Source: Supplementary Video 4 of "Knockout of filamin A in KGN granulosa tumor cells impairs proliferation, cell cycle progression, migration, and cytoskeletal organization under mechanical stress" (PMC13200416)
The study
The authors use CRISPR/Cas9 to delete filamin A (FLNA), an actin-crosslinking protein, in KGN cells, a human line from an adult-type ovarian granulosa cell tumour, and compare knockout clones with unedited cells.

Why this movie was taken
It is most likely the wild-type (unedited) reference for the random-motility assay. Cells were seeded sparsely in a 35 mm dish with no insert or scratch, in medium with 10% serum at 37 °C and 5% CO2. Single panel, transmitted-light (phase-contrast) greyscale, no fluorescent marker. One frame every 20 min for about 48 h; the printed clock (h:min) runs from 00:00 to 47:40. Scale bar 100 µm. Individual cells were tracked by hand in such recordings to measure speed.

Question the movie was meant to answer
How do individual KGN cells move, and how fast, when no wound or other directional cue is given?

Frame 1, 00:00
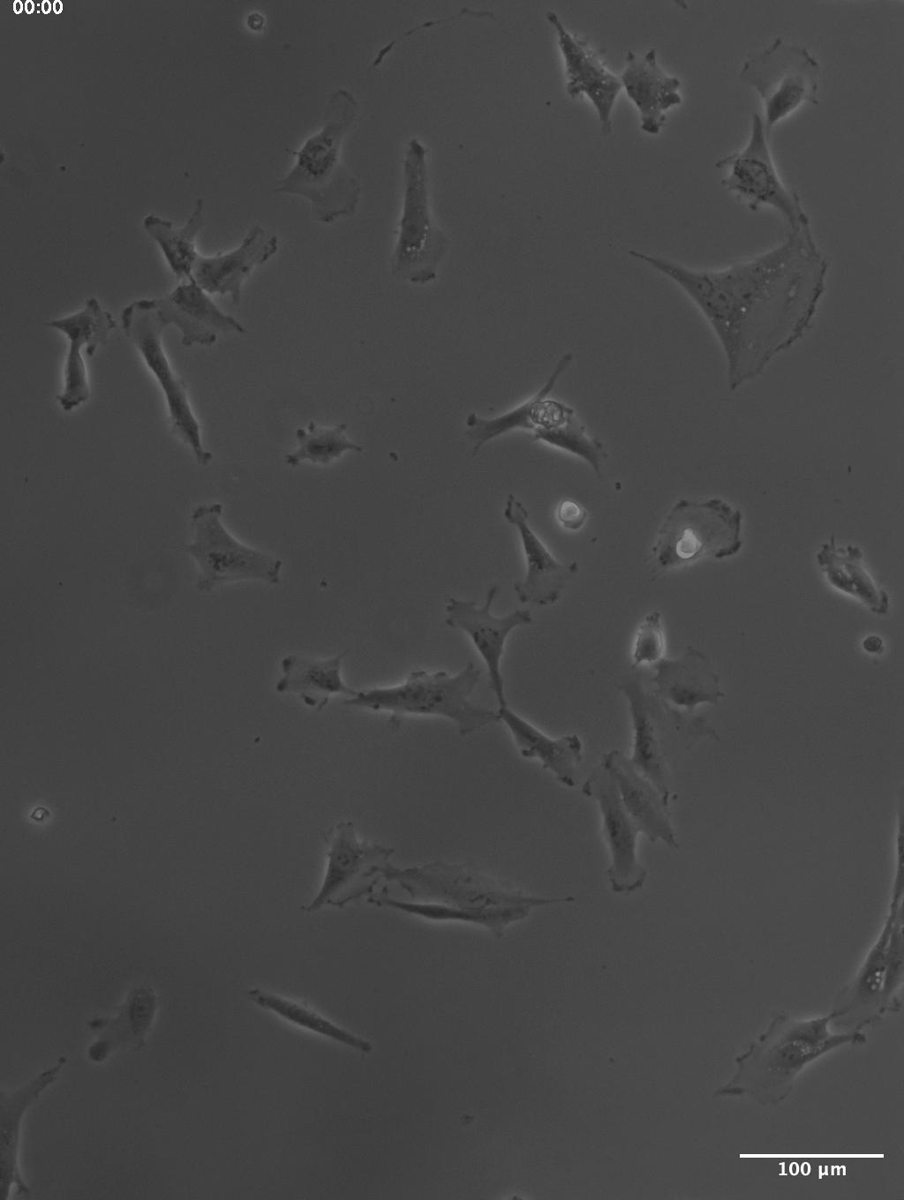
KGN cells are tumour-derived granulosa cells that grow attached to the dish and crawl individually. In crawling cells generally, actin polymerisation pushes out a flat lamellipodium, integrin adhesions grip the substrate, and myosin II contraction pulls the cell body and tail forward. Filamin A crosslinks actin into networks and ties them to integrins and the membrane, so it could influence both protrusion and grip. This movie, probably of unedited cells, asks how far and how persistently cells travel when no wound tells them where to go; serum supplies growth factors, but no deliberate gradient.

The cells have already attached and spread, and most are surrounded by open substrate. Several are polarised, with a broad fan at one end and a narrow tail at the other; the thick, phase-dark rims on the fans are probably ruffles, where the edge folds upward. Their long axes share no common direction, as expected without a cue. Others are spindle-shaped or multipolar, and some touch through thin processes, so collisions may also steer them. One cell is far larger than the rest, possibly polyploid. The few rounded, phase-bright cells could be mitotic, dying or loosely attached; later frames must decide, as they must for actual movement.

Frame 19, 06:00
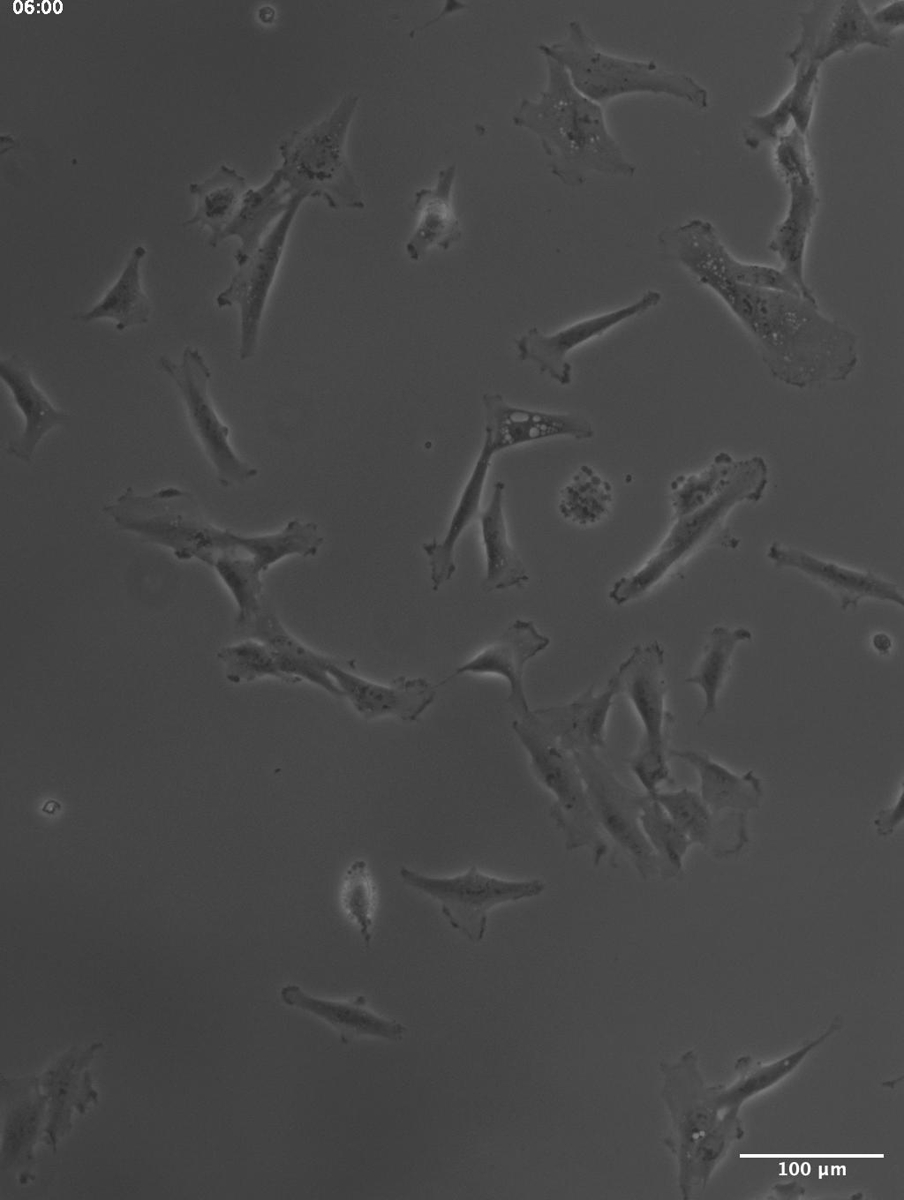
The KGN cells are clearly motile, but with no directional cue much of their effort goes into repolarising rather than covering distance. The giant cell shows this best: its broad front and narrow tail give way to an elongated body with ruffling edges at opposite ends, then to a new axis, while its centre barely moves. Competing protrusions probably pull against each other until one wins. The lone spindle cell low in the field shortens repeatedly, at about 00:20, 02:00, 03:40 and 05:40, its length swinging between roughly 60 and 120 µm, yet it nets only about 25 µm in six hours. Elsewhere, cells link end to end and part within hours, so contacts look transient.

Division is already under way. A cell at lower left is a smooth sphere at 01:40, elongated at 02:00 and a spread daughter pair by 03:00; another at upper right goes from sphere to two cells between 02:40 and 04:00. The cell that rounds against the giant cell is two-lobed at 01:20; a bright body then rides on the giant cell, blebs at 04:00 and spreads by about 04:40, probably a slow daughter. Another cell stays put, covered in blebs, perhaps failing to spread. Filamin A-deficient melanoma cells bleb extensively (PMC3411599), but one blebbing cell cannot settle genotype.

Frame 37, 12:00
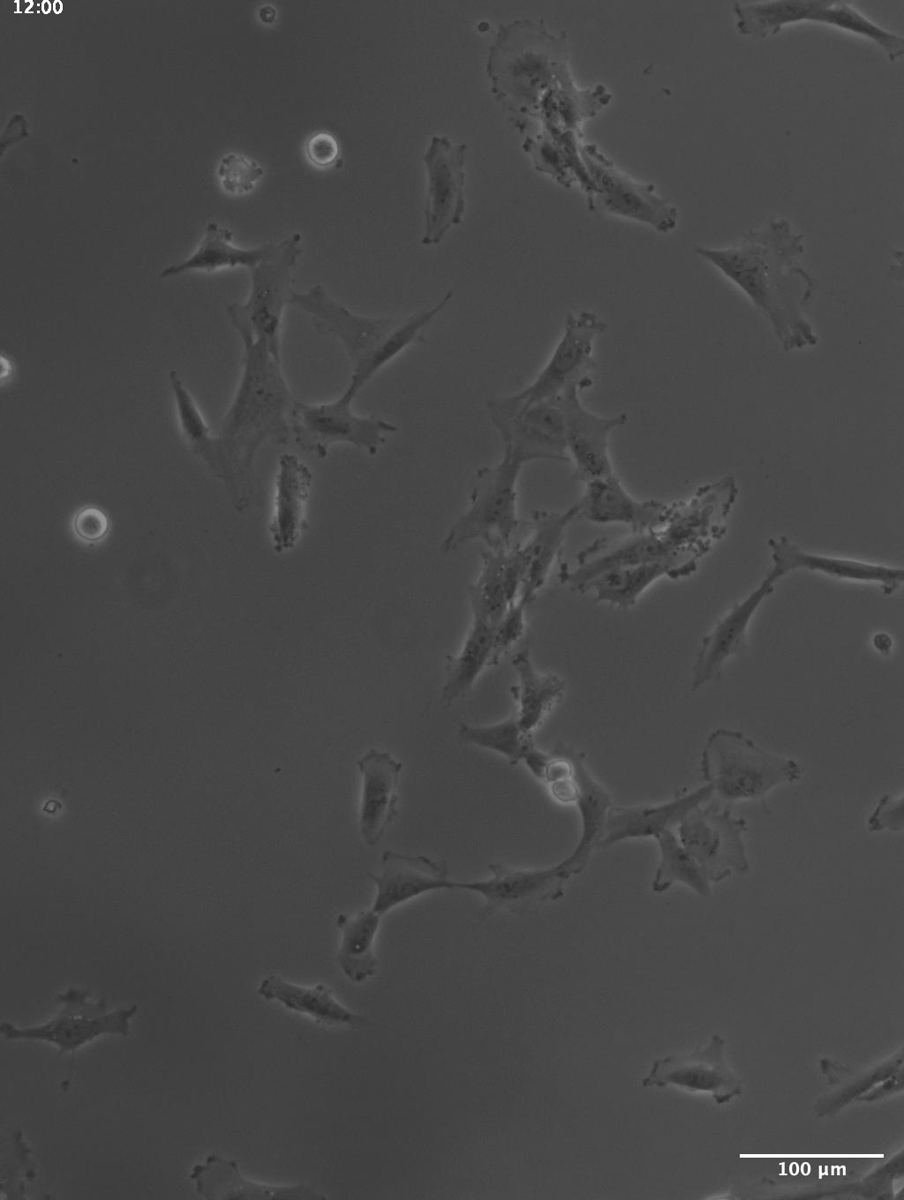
Without a directional cue, the KGN cells keep wandering, but encounters now organise much of the field: mid-field cells string into branched chains whose members swap places while the connection persists. Thin processes and stretched bodies suggest that cells grip and pull on each other, probably through cadherin adhesions, although crowding alone could also prolong contact. Motility varies widely: the giant cell, which had barely shifted, joins a chain, reaches the field edge by about 9 h and is out of view by 11:40, whereas the lone spindle cell below still nets little displacement.

Division runs throughout. Two neighbours low in the field round up at 06:20 and 06:40 and are slim spread cells again by about 07:20; one has become two cells by 08:00. The cell near the top that was a sphere at 05:20 respreads with a bright body on it, and two cells, briefly joined by a thread, stand there by 09:00. Such delayed respreading shows that a bright rider can be a living daughter. On the central chain, a doublet at 12:00 suggests late cytokinesis. At upper left, one cell is smooth and round at 12:00 while its neighbour has been compact and blebbed since about 11:00. The blebbed cell I thought was failing has spread by 8–9 h.

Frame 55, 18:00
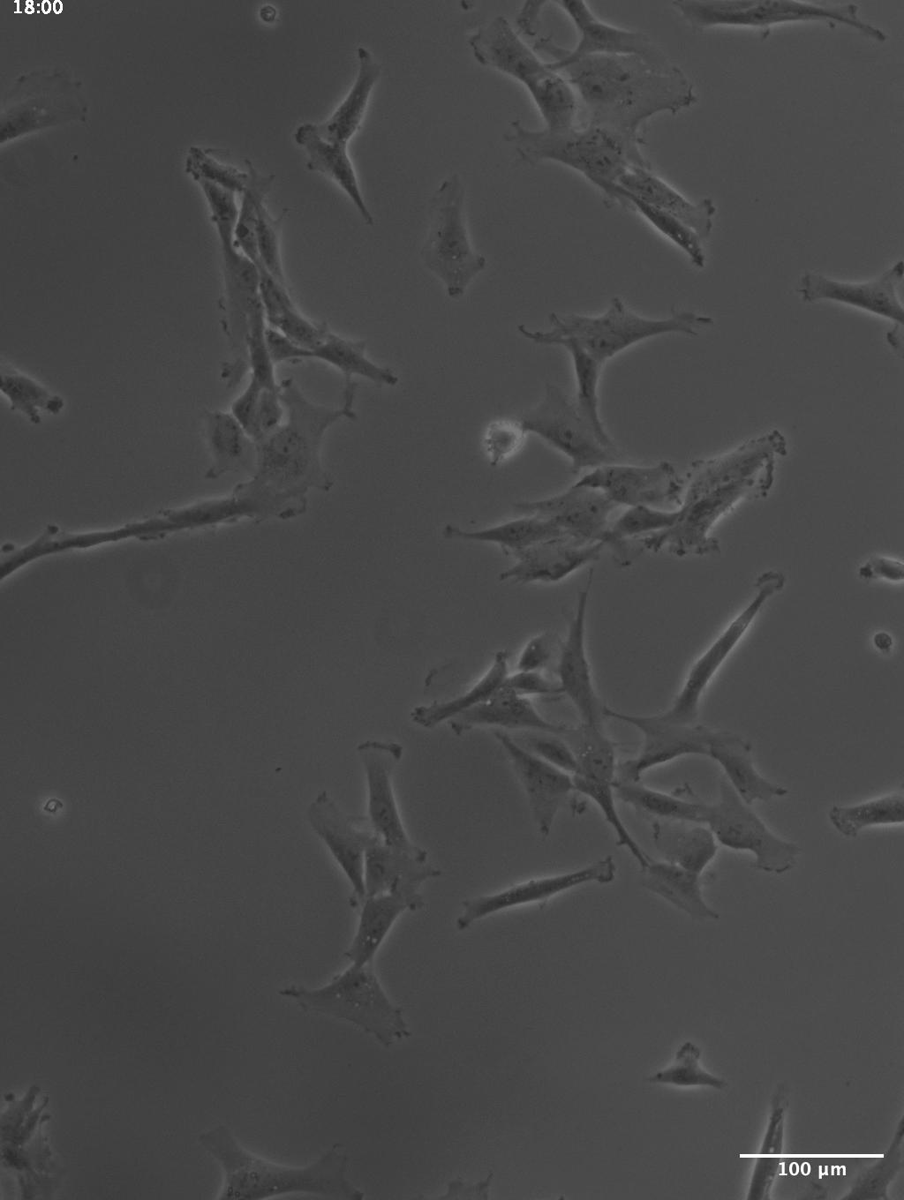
The KGN cells at upper left go through a run of probable divisions, which weakens any idea of shared stress. The cell that was blebbed at 12:00 becomes a smooth sphere at 12:20 and two bright lobes at 12:40; a cell just below is a sphere at 12:20, lobed at 12:40 and replaced by slim cells at 13:00. The smooth sphere seen at 12:00 has respread by 13:00, and two slim touching cells sit there by about 14:40. The doublet on the chain gives way to slim spread cells by 12:20. The upper-left lobed pair recovers slowly: it stays compact and heavily blebbed until about 15:40, flattens by 16:20 and joins the left-hand cluster, so blebbing after division can last hours and still be survivable. Further cells round up at 14:20 and 15:20.

Contact increasingly shapes movement. The once-isolated lower spindle cell meets the chain above it at 13:20 and broadens at its base. Adhesion remains reversible: a spindle cell at right leaves one neighbour by 12:20, holds on to the cluster below until about 16:20, lets go, touches the first neighbour again at 17:00 and has parted by 17:40, presumably as traction outpulls weak junctions. The solitary cell near the top nets only about 30–35 µm in six hours.

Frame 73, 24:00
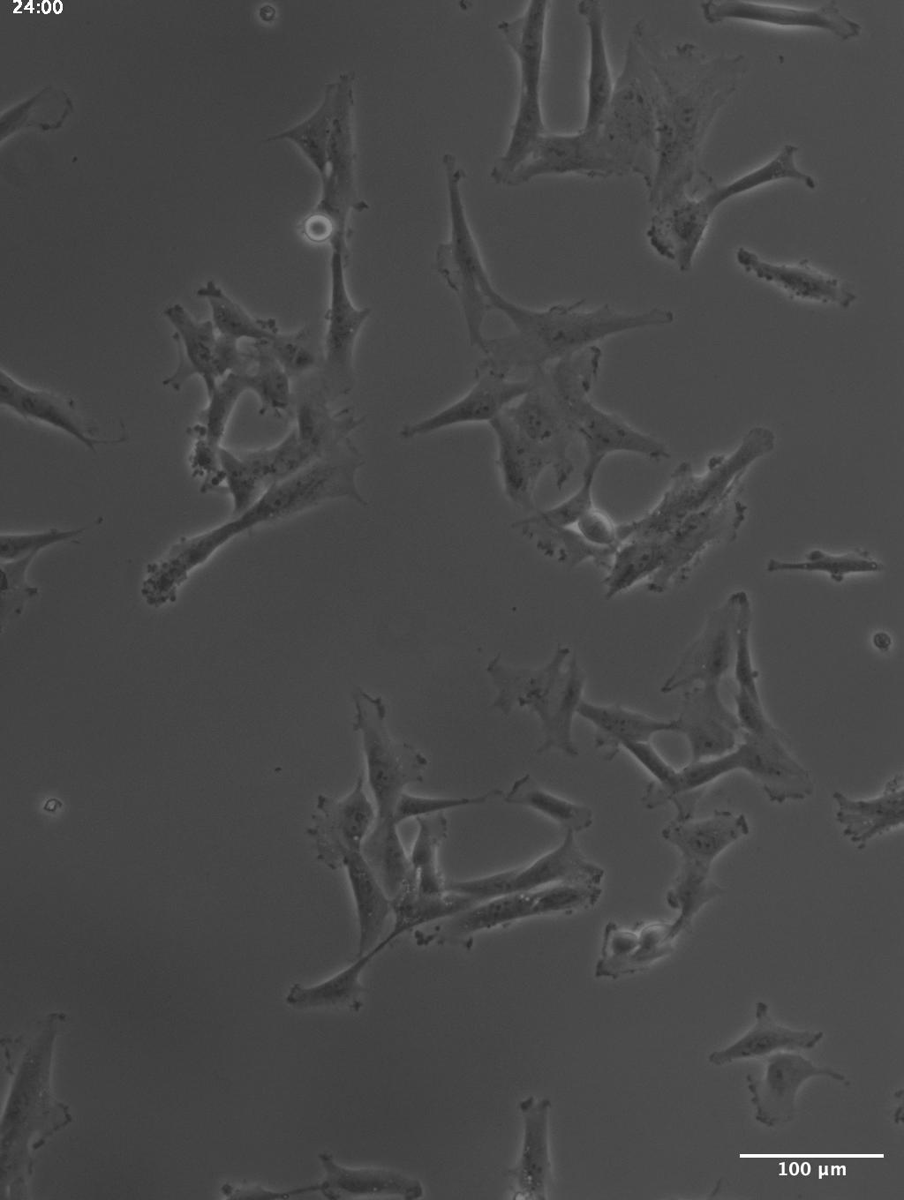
The KGN cells repeatedly join and break their networks, so their apparently random motion is increasingly a tug-of-war between contact and traction. By 20 h end-to-end cells link the lower-left cluster to the central chain. At 21:40 that chain touches the granular, blebby cells' group at mid-right, and the joining cell thins into a tether that holds through 23:20 and has parted by 23:40. Such thinning before release suggests opposing actomyosin pulls on weak junctions. Cells can shift quickly: the long process of the left cluster draws in its outer end by roughly 90 µm between 18 and 20 h, while the large granular cell at mid-right stays near its place. The solitary top cell also stretches out and meets the cell below it by about 22:40.

Several roundings now look like divisions. In the lower cluster a sphere at 22:00 is a doublet at 22:20 and slim cells at 22:40; another goes from oval at 23:20 to two lobes at 23:40 and slim cells at 24:00. A third splits into two bright, spreading bodies at lower right by 24:00. Not every pair is a division: the two touching cells farther down met by crawling together.

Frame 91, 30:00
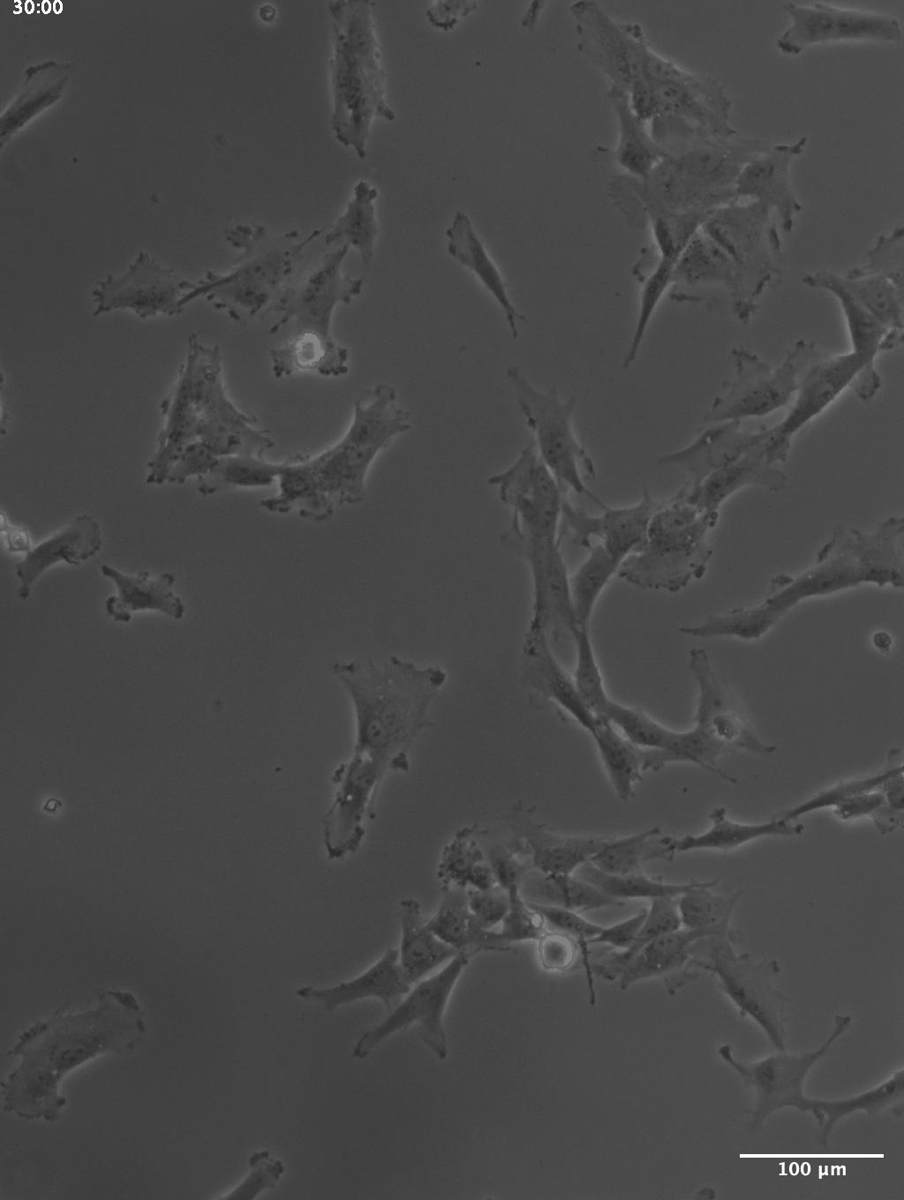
The KGN cells' contact networks both compact and fragment over these six hours, showing that cohesion does not hold against sustained pulling. The left ring keeps its long upper strand through 28:40, loses it by 29:00 and opens into separate upper and lower groups by 29:20. Near mid-field, a spindle cell at 29:00 is tied to the cell below by a drawn-out thread; by 29:20 the thread has snapped and its rear then shortens, while its front scarcely advances. Retraction of a tensed tail, probably by myosin II, explains this better than forward crawling.

The largest displacement is also pulled. A column of cells enters from below behind a broad front and reaches the lower cluster by about 28:20. Its base then lets go, and between 28:40 and 29:40 its trailing part is drawn in, carrying a bright rounded body about 125 µm. Rejoining is just as quick: cells link the mid-field groups again by 24:40.

Rounding continues. A sphere at upper left splits into two lobes at 24:20 and has respread by 24:40. A smooth cell at 29:00 in the same group is elongated by 29:20 and remains bright on a spread neighbour at 30:00, so division with a slow daughter or loosened adhesion remain possible.

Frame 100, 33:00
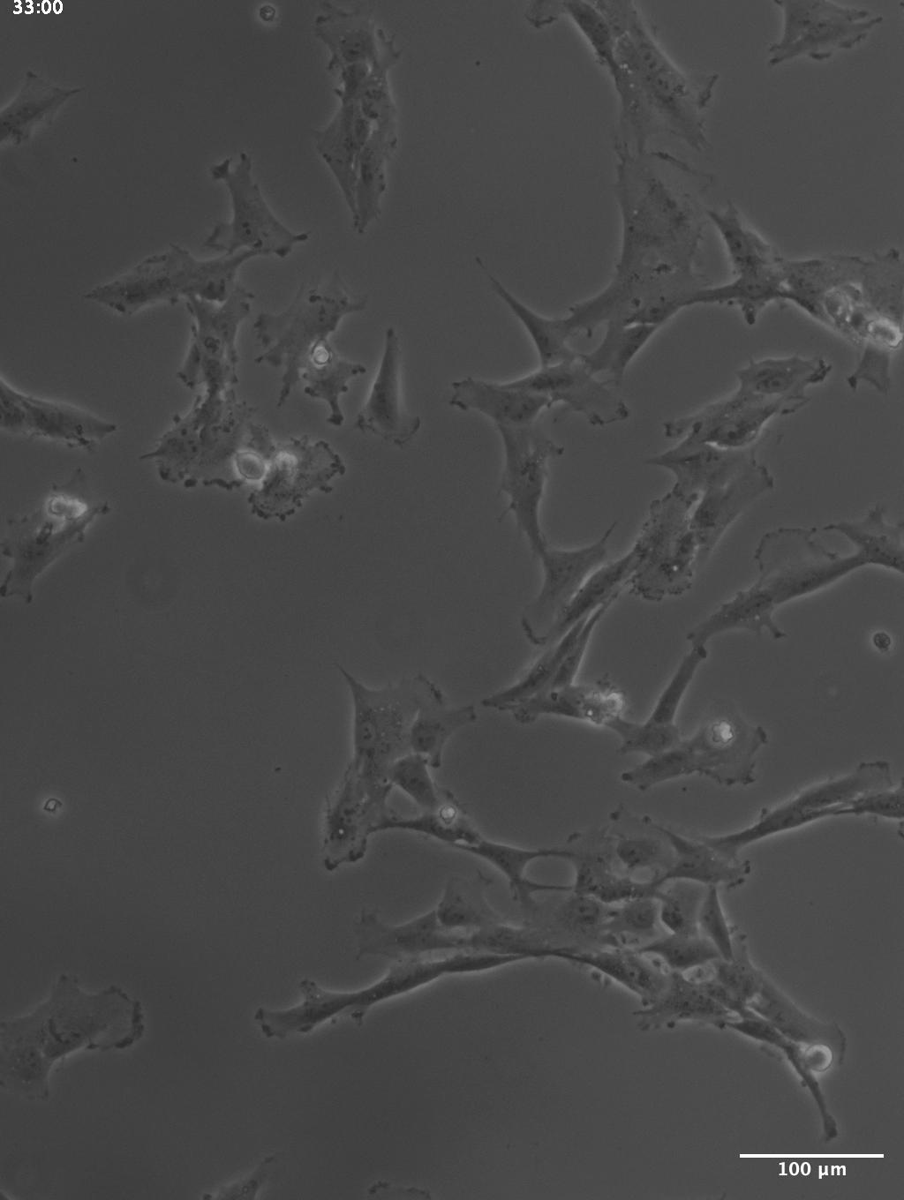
The KGN cells divide and rebuild their contact network at the same time. On the lower cluster's left arm a cell is smooth and round at 31:00, two bright lobes sit there at 31:20, and slim spread cells by 31:40–32:00. Rounding probably lowers traction only briefly, because spread cells soon occupy the same arm, now a long, stretched strand. Several other roundings also resolve within an hour: one by the central chain is a sphere at 30:40, a doublet at 31:00, blebbed at 31:20 and flat by 31:40, a blebbed stage that daughters often pass through elsewhere.

The lower cluster loosens from a clump into an arched band. One of its cells reaches upward at 31:20 and touches the neighbouring mid-left pair by 31:40, suggesting protrusion followed by adhesion. The spindle cell freed at 29:20 contacts the chain below by about 31:00, so its freedom was short.

The bright body in the upper-left group persists through 33 h on a spread cell. So long a delay makes a simple division less likely and fits a loose or dying cell, but the giant cell's early rider respread after about three hours, so a slow daughter is not excluded.

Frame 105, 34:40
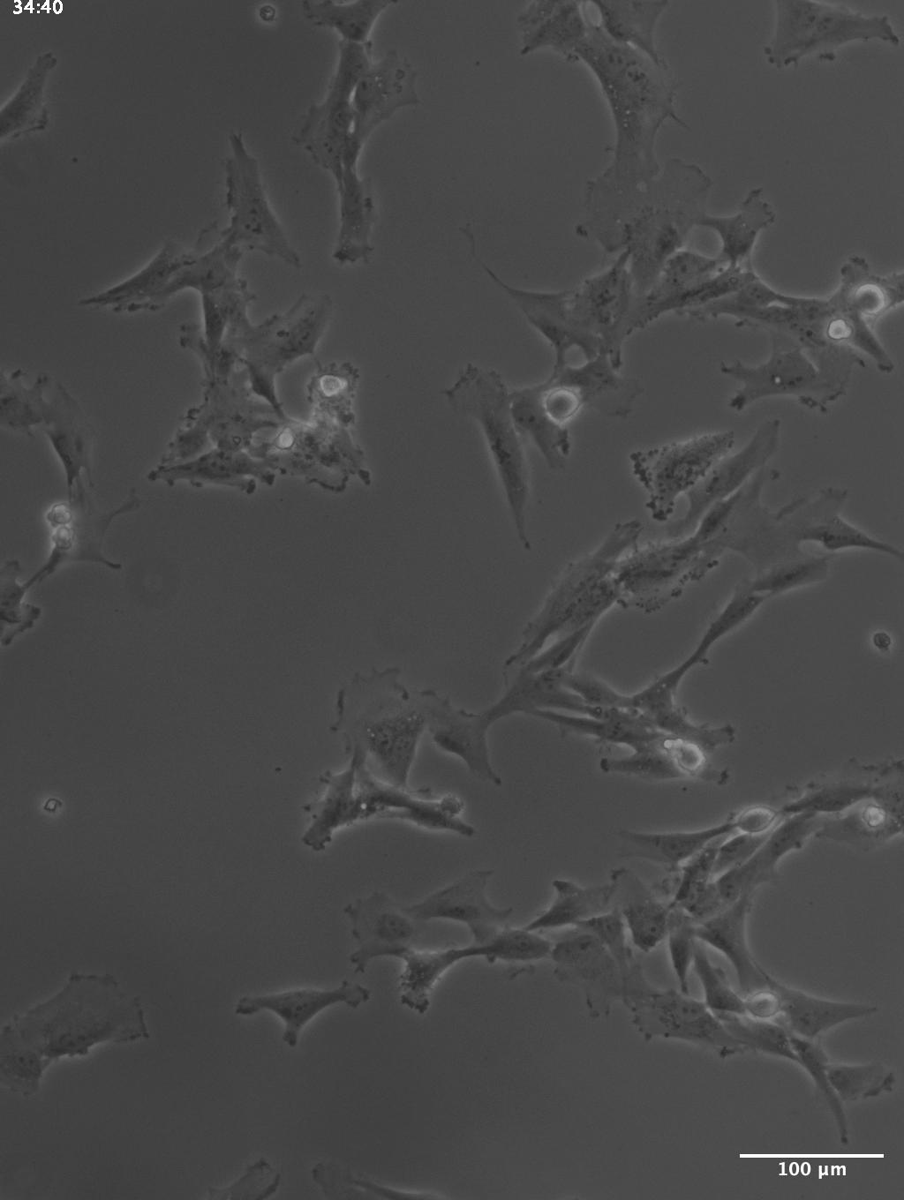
The KGN cells exchange partners within tens of minutes, so single junctions fail and re-form faster than the overall network changes. The tip of the lower cluster's left arm breaks away at 33:20, is linked again by 33:40, and parts once more by 34:40, retaining a spindle shape. Repeated myosin-driven pulling on weak contacts, relieved by new protrusion, would explain this cycle. The mid-left pair loses its link to the lower cluster by about 34:20 but has joined the central chain, which itself lost its upper tether by 33:20.

At that chain's upper end, a cell is compact and heavily blebbed at 34:00, then more spread with a beaded rim by 34:40. Recoil after detachment could cause this, as sudden contraction raises cortical pressure, but I cannot see the release directly.

A large smooth cell rounds up beside the freed mid-field spindle cell at 34:40, possibly for mitosis. Bright bodies in the upper-left group persist on spread cells and remain unresolved: loose, dying or slow to respread.

